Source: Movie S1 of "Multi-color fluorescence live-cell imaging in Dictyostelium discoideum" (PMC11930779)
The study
The authors test newer fluorescent proteins, alone or as protein tags, in the social amoeba Dictyostelium discoideum (Ax4 cells), and try combining them for four- and five-colour live confocal imaging.

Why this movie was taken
It is the four-colour test in vegetative (growth-stage) cells, with no drug or other perturbation described. The cells carry four markers: GcvH1(N99)-mTagBFP2 for mitochondria (cyan), PKBR1(N150)-Achilles for plasma membrane (yellow), Dajumin-mScarlet-I for contractile vacuole (magenta) and HistoneH1-miRFP670nano3 for nucleus (red, near-infrared). Panels from left to right: merge, cyan, yellow, magenta, red. Imaging was by multibeam (spinning-disk type) confocal, one frame every 10 s; the printed clock (min:s) runs from 00:00 to 03:00, 19 frames. Scale bar 5 µm.

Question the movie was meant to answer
Can the four markers be told apart in the same living cell, where does each signal lie, and how do the labelled structures change shape and position relative to one another over time?

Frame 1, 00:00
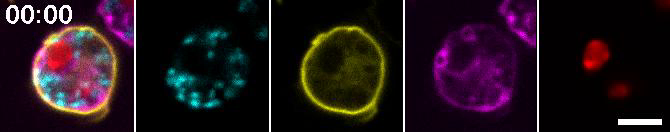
This Dictyostelium growth-stage amoeba has no cell wall. Its actin cortex reshapes the surface, and its contractile vacuole expels the water that enters by osmosis. From other work, this vacuole is a network of tubules and bladders: proton pumps help drive filling, and the bladders discharge at the plasma membrane while their membrane is kept for reuse. Dajumin marks that network, the PKBR1 fragment the plasma membrane, the GcvH1 fragment mitochondria and histone H1 chromatin. The unperturbed cell tests whether all four can be followed together; 10 s sampling should show bladder turnover but may miss brief discharges.

The cell is now compact and nearly round, about 10 µm across, with one small surface protrusion and no dominant pseudopod. PKBR1 outlines it continuously, with weak signal inside. Mitochondria are short and scattered, many near the periphery, and absent from the nucleus. Dajumin forms small rings near the cell edge, probably bladders in section, plus internal strands and a cortical line, fitting a vacuole network spread beneath the membrane. Histone H1 marks one bright, uneven nucleus and a dimmer body, perhaps a second nucleus partly out of focus, since axenic cells are often multinucleate. The neighbour has strong Dajumin but almost no PKBR1 signal, suggesting that expression varies between cells.

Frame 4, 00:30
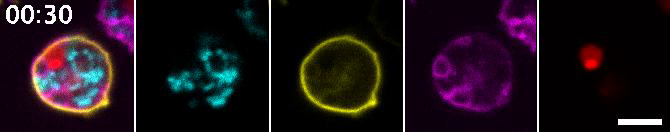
The contractile vacuole network is cycling, with two bladders filling while a third appears to empty. Beside the nucleus, the small Dajumin ring first lengthens along the plasma membrane by 00:10, then rounds into a wider bladder about 2 µm across by 00:30, as expected when entering water inflates a slack compartment. At the opposite surface a lumen opens in thickened Dajumin by 00:20 and widens by 00:30. The upper bladder goes the other way: its lumen is lost by 00:10, leaving a compact bright patch that then lies flat under the membrane. This fits discharge with the bladder membrane retained, but fluid release is not visible, and drift out of focus is possible.

The cell's section shrinks from about 92 to 76 µm², far more than one small bladder's water could explain, so the cortex is probably rounding up or the slice has moved away from the widest level. Mitochondria leave much of the periphery and clump; by 00:30 they surround a space with no Dajumin rim and undiminished cytosolic PKBR1, so it may be open cytoplasm rather than a vacuole. The PKBR1-lined protrusion swells, then shrinks to a small point, as cortical remodelling would produce. The second histone H1 body fades, most likely by leaving the focal plane.

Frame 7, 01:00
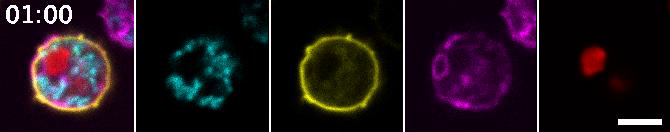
The contractile vacuole runs through a likely discharge and refill in 30 s. The bladder beside the nucleus, round at 00:30, is by 00:40 a dense, flat Dajumin patch against the plasma membrane. Small lumens reopen there at 00:50, and an elongated ring is back by 01:00. Total Dajumin at the site stays within about 10% while its peak rises by two thirds and falls again, so the membrane was compacted and reused rather than lost from focus. PKBR1 does not visibly line the new bladder, which suggests the two membranes do not mix; other work describes a brief kiss-and-run fusion (PMC9344532).

Other bladders cycle out of step. The flattened upper one reopens as a thin lens at 00:40, is oval at 00:50 and is a dense flat band again by 01:00, while the lower one is round, about 2.5 µm across, at 00:40 and collapses by 00:50 to a patch against its own stretch of membrane. The three probably fill and empty independently.

The dim histone H1 body returns, partly overlapping the lower bladder at 00:40, and from 00:50 sits in a mitochondria-free gap, strengthening the case for a second nucleus. Mitochondria regroup around both nuclei and back toward the periphery. The old PKBR1-lined protrusion is gone by 00:50, and several smaller ones appear by 01:00, probably from local cortical actin activity.

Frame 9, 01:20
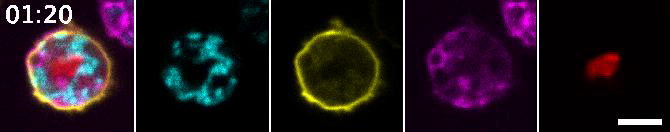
The main nucleus shifts and deforms while the contractile vacuole keeps its refilled bladder. Histone H1 marks a rounded nucleus nearer the cell edge until 01:10. By 01:20 it lies about 1 µm closer to the cell centre and is angular and elongated. Mitochondria rearrange around its new position, which suggests movement of the cell interior, probably from microtubule pulling and cytoplasmic flow. Rotation or a different optical slice could also change its outline.

The Dajumin-lined bladder beside the nucleus's old position stays open throughout. It becomes angular where the surface points outward at 01:10, then rounds up at about 1.8 µm across by 01:20. No discharge is evident, and this filled phase now roughly matches the previous one in length. The lower bladder's membrane stays a dense, flat patch on the plasma membrane, so that site has not yet refilled. PKBR1's faint cytosolic signal is excluded from the open lumen.

The dim histone H1 body fades again, but a mitochondria-free gap remains in its place, consistent with a second nucleus just out of focus. PKBR1 shows a new, diffuse tuft on the upper surface by 01:20, probably a small ruffle.

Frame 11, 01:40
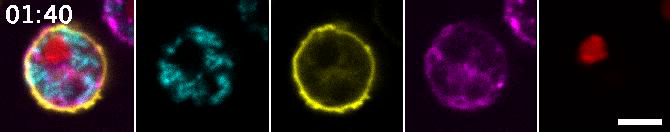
The nucleus is being carried through the cytoplasm. Histone H1 shows it leaving the cell centre and travelling about 2 µm toward the upper surface in 20 s, in two similar steps, while it becomes more compact. The mitochondria-free space moves with it as the cell outline stays nearly fixed, which favours transport within the cell over whole-cell drift. Forces on its microtubule-linked centrosome or cytoplasmic flow could drive this; neither is visible.

The bladder at the cell edge narrows by 01:30 and keeps only a small lumen at 01:40. Partial emptying or a shifted slice would fit; it does not collapse into a flat patch as at 00:40. In the opposite half the vacuole is filling: a small lumen opens in the flat lower patch at 01:30, again at a site used before, and by 01:40 Dajumin outlines a much larger space beside it, about 3 µm across and dark for cytosolic PKBR1. This space matches the gap that reopens among the mitochondria, so the gap is probably a bladder; histone H1 there is barely above background. Dajumin also forms a diffuse mesh below the nucleus, perhaps contractile vacuole tubules entering the plane, or Golgi carrying new Dajumin.

The upper PKBR1-lined ruffle subsides by 01:40, while small projections roughen the opposite surface, consistent with local actin turnover.

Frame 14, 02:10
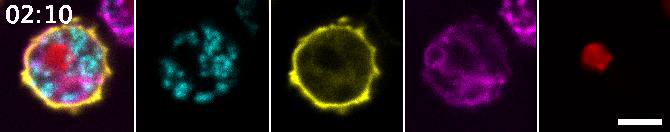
The contractile vacuole now shows its largest bladder so far. By 01:50 the bladder seen forming at 01:40 is a round Dajumin ring about 3.5 µm across, free of mitochondria and dark for cytosolic PKBR1, as a water-filled lumen should be. It narrows by 02:00 and is lost by 02:10, leaving dense Dajumin strands and sheets. Discharge with membrane retained would explain this, but the bladder could also have left the focal plane.

The cell-edge bladder reopens by 01:50, narrows at 02:00 and is round again, about 2 µm across, at 02:10. It never flattens, so the 01:40 narrowing was probably not a full discharge.

The main nucleus no longer travels steadily; it shifts back and forth by 1 µm or less and changes shape, as fluctuating cytoskeletal forces would cause. PKBR1 marks short projections around most of the surface, probably actin-driven filopodia or small ruffles, with no dominant front. The cell's section, which had contracted by 00:50, is back to about 92 µm², so the cell has spread again or is being cut nearer its widest level. Mitochondria look more compact by 02:10, though fission cannot be distinguished from reorientation.

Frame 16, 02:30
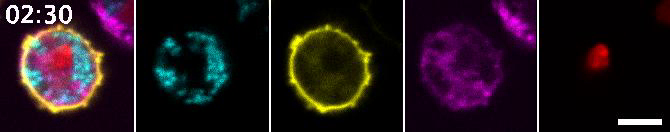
The cell-edge bladder probably discharges or collapses, while mitochondria gather into a peripheral layer. Dajumin still outlines its lumen at 02:20, with a bright thickening on the nuclear side; by 02:30 the clear ring is gone and an irregular, dense patch lies between its site and the nucleus. This is the first obvious loss of this bladder since 00:40, but the patch is less flat against the plasma membrane than then, so tilting out of focus remains possible. Most remaining Dajumin-poor areas contain mitochondria or the nucleus, so they are not bladders, and the large deeper bladder has not visibly refilled.

Mitochondria clear the region around and below the nucleus, which contains Dajumin mesh, and form an arc between nucleus and cortex by 02:30. Transport, flow or cell rotation could do this. Histone H1 becomes narrower and uneven as the nucleus shifts slightly inward, so it may be deforming or turning. PKBR1-lined projections appear at new sites as others subside, indicating continued cortical turnover without polarization.

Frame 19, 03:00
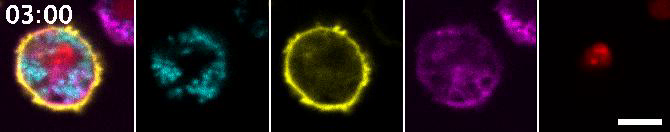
The contractile vacuole reorganizes into small bladders on the side of the cell away from the nucleus. By 02:40 Dajumin has lost the dense patch near the nucleus but keeps a mesh in that opposite half; by 03:00 it lines a round lumen about 1 µm wide near the edge and a flatter one along the plasma membrane. Both lack mitochondria, fitting early filling of network membrane, although bladders could have entered the focal plane. The earlier cell-edge bladder does not clearly refill at its old site, so its discharge at 02:30 remains unproven.

PKBR1 also appears in faint patches inside the cell, between the nucleus and the nearby cortex, at 02:40 and 03:00. They could be plasma membrane taken in by endocytosis or a surface fold entering the plane; no uptake event is visible.

The mitochondrial arc persists at 02:40, breaks into clumps by 02:50 and regroups by 03:00 around a gap holding the nucleus and a Dajumin strand. This reversal suggests continual transport or flow, not a settled peripheral layer. Histone H1 stays within about 1 µm of its place but rounds up from a lobed outline, probably deforming or turning. PKBR1 shows a persistent tuft above the nucleus and changing projections elsewhere, so the cell ends unpolarized, with all four compartments still distinguishable.

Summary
This growth-stage amoeba handles incoming water with a contractile vacuole network while its cortex and cytoplasm keep remodelling. The Dajumin-lined cell-edge bladder filled by 00:30, became a flat membrane patch at 00:40 and reopened at the same site by 01:00, with its total Dajumin nearly unchanged. This fits discharge with the membrane retained for reuse. An upper bladder collapsed by 00:10, reopened at 00:40–00:50 and was flat again at 01:00; a lower one opened at 00:20, was round at 00:40 and collapsed by 00:50. The cell-edge bladder narrowed at 01:40, was round again by 02:10 and was lost by 02:30. A deeper bladder, visible at 01:40 and largest at 01:50, was gone by 02:10, and small bladders appeared elsewhere by 03:00. Bladders therefore probably cycle independently, although loss of focus could mimic some emptying.

Mitochondria alternated between clumped, scattered and peripheral arrangements without settling, probably through microtubule transport and flow. The nucleus shifted and changed outline, and began near one side of the cell but ended closer to its middle. A dim second histone H1 body came and went early, probably another nucleus out of focus. The cell's section shrank by about a fifth by 00:50 and recovered by 01:50, through rounding and respreading or a changed slice. PKBR1 showed a nearly smooth surface becoming covered in short projections by 02:10, with no dominant pseudopod.

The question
The movie clearly shows that the four markers can be told apart in one living cell. At 00:00, 01:00 and 02:10, PKBR1 outlines the surface, GcvH1 marks separate cytoplasmic bodies, histone H1 fills the nucleus, and Dajumin marks bladders, mesh and a cortical line about 0.3 µm inside PKBR1. The nucleus is dark for GcvH1, and the neighbour's strong Dajumin gives almost no PKBR1 signal, arguing against strong crosstalk. The larger PKBR1 tufts after 01:20 carry a faint Dajumin haze, which could be surface Dajumin, blur from below or weak bleed-through; single-label controls would be needed to decide.

Relative movement is answered partly. Bladder turnover (00:00–01:00, 01:40–02:30), mitochondrial regrouping and nuclear shifts are visible, but one plane every 10 s cannot always separate emptying from focal drift.

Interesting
The cell-edge bladder empties and refills at one site, and the upper and lower patches also reopen where they collapsed, suggesting lasting docking sites at the plasma membrane. Confidence is moderate to good for the cell-edge site, where membrane signal is conserved, and lower for the others. In other work a single bladder filled and was expelled in 40–70 s in cells placed in water (PMC7262877), comparable to these cycles. Fast volumetric imaging under different osmolarities, or with discharge proteins such as Drainin (PMC1513554) or Rab8a (PMC9344532) perturbed, would test this.

The cell outline shifts sideways by about 2 µm over the movie while the nucleus ends near its starting place in the field. The neighbour's near edge holds its place until about 02:10, then moves less than 1 µm the same way, so drift cannot explain the whole shift. The cell body may creep without a large pseudopod, with the nucleus lagging behind. Confidence is moderate; rolling is an alternative. Three-dimensional tracking with microtubule and actin markers, with and without microtubule depolymerization, could separate them.

PKBR1-lined projections multiply between 01:00 and 02:10 and remain at 03:00. This could be spontaneous filopodial or ruffling activity, or a response to illumination, especially the short-wavelength light for mTagBFP2. The change is clear but its cause is not. Varying the light dose while imaging an actin reporter would test it.

